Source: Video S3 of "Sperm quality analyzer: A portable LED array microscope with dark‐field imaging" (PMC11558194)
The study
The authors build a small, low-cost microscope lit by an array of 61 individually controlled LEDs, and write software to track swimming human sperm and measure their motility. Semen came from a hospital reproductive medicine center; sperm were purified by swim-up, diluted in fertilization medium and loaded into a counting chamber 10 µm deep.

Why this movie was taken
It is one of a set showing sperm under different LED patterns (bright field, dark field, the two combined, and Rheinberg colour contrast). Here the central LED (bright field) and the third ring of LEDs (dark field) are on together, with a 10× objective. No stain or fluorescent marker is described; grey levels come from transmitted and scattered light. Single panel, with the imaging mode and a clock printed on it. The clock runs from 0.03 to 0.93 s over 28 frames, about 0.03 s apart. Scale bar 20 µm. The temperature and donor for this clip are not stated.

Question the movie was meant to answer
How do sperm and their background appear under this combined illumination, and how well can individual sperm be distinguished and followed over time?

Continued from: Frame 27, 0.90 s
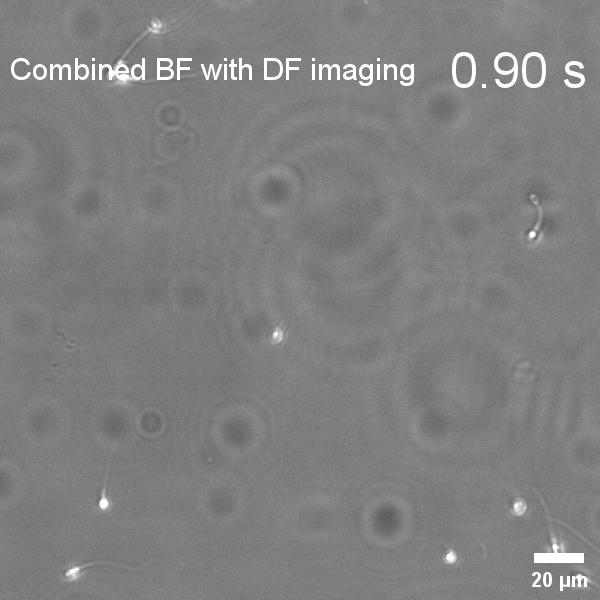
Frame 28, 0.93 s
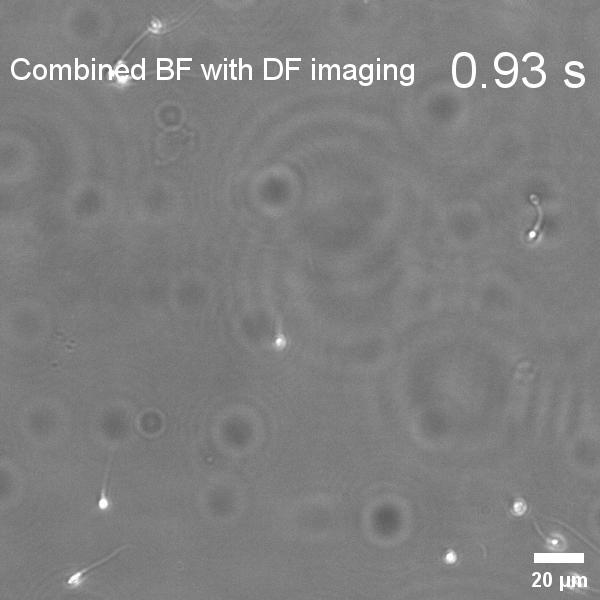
The central sperm drives out of its off-phase: its head moves about 3 µm, mostly forward, becoming compact again, and about 10 µm of tail base reappears behind it. A very faint streak over 30 µm back is probably its outer flagellum, since a trace of the curve between them can be followed. Forward movement after a sideways recoil keeps to the 0.1 s rhythm, and this is the only clearly progressive cell that stayed in the field; the one that slipped out at the left edge early on was probably swimming too.

The lower-left sperm resolves its S-bend into about 25 µm of nearly straight tail, while its head recoils about 3 µm, mainly across its axis. It is alive and beating but still gains little ground. In the upper-left pair, the lower cell's flagellum is back in the shape it had at 0.03 s and its head back in place, completing one apparent cycle of about 0.9 s. A beat close to the frame rate could look this slow, so the true rate is uncertain.

The lower-right pivoting sperm's head shifts about 2 µm and becomes ringed, probably tilting or leaving focus, and its visible tail shortens to about 11 µm. The straight-tailed and coiled-looking cells never moved, so both are probably immotile. Heads can be followed throughout, but flagella stand out only intermittently.

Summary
Human sperm swim when dynein slides the axoneme's doublets and bends the flagellum; each bend pushes on the fluid and swings the head. Here, cells with visible beating differ greatly in how much of it becomes travel. The central sperm is the only clearly progressive cell that stays in the field. Between 0.03 and 0.93 s its head gains about 48 µm in a straight line (roughly 53 µm/s), zigzagging 3–4 µm sideways. Throughout, it repeats a rhythm of roughly 0.1 s, alternating advance with sideways recoil, while its head changes brightness and its tail cycles from a bow to one side, through a bend to the other side, to an S. This fits a regular bending wave, perhaps with rolling or tilting. A second sperm, at the left edge, slips out of the field head-first by about 0.2 s with its tail trailing, so it was probably swimming too.

The lower-left sperm keeps bending its tail, visibly S-shaped at 0.77 s, yet swings 2–4 µm per step and drifts only about 3 µm, mostly across its axis. The lower-right pivoting sperm swings up to about 7 µm per step but ends about 4 µm from its start. Both may be loosely tethered or beating inefficiently. In the upper-left pair, the lower cell bends its tail through one apparent cycle in about 0.9 s while its head only rocks by 2–3 µm. The straight-tailed and coiled-looking cells hold position and shape and are probably immotile.

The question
The movie answers partly. Dense heads scatter strongly and stand out from a mid-grey background throughout. The central head can be followed from 0.03 through 0.20, 0.57 and 0.77 to 0.93 s, and the steady positions of other heads separate swimmers from stationary cells. The broad rings, probably out-of-focus particles, stay fixed and do not hide that swimmer.

Flagella are less reliable by eye: the central tail looks like a stub at 0.20 and 0.57 s but about 28 µm long at 0.77 s. It is there all the time, however; once the fixed background is subtracted, at least parts of it can be traced to about 25–35 µm in every frame, so low contrast against the uneven background, more than loss of the tail from view, limits tracking. In the lower-right group, the pivoting tail crosses a fixed filament from another cell, and its head becomes ringed at 0.93 s. The companion bright-field and dark-field clips have no such broad rings, but they show other fields and cells, so they cannot show whether combining the two helps.

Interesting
1. The central sperm's path bends to one side, by roughly 20° between the first and last thirds, mostly before about 0.7 s. This could reflect an asymmetric beat, perhaps calcium-regulated, or steering by a nearby wall. In mouse sperm that do not roll, an asymmetric beat gives circular paths, whereas rolling straightens them (PMC4354980). The bend is fairly clear, its cause a guess. Longer tracks at known height, with and without a CatSper blocker, would test it.

2. The 0.1 s rhythm of head shape, recoil and tail shape suggests beating, perhaps coupled to rolling. Its repetition is well supported, but three frames per cycle cannot separate 10 from 20 Hz, or a roll from a tilt. The same doubt affects the other cells: adhered human sperm beat at a median near 19 Hz (PMC4448887), so the upper-left cell's 0.9 s cycle could be a truly sluggish beat or a fast one close to the frame rate. Imaging above 200 frames per second with three-dimensional tracking would settle both.

3. Only one or two of about eleven cells progress, though swim-up selects motile sperm. At least two others beat while going almost nowhere, and one bends its tail from a held head, so these are alive but stuck or inefficient, with good confidence. The unmoving cells could be dead or quiescent, and the looped one could have coiled its tail under osmotic stress. A vitality stain, protein-coated chambers and osmolality checks would distinguish these.

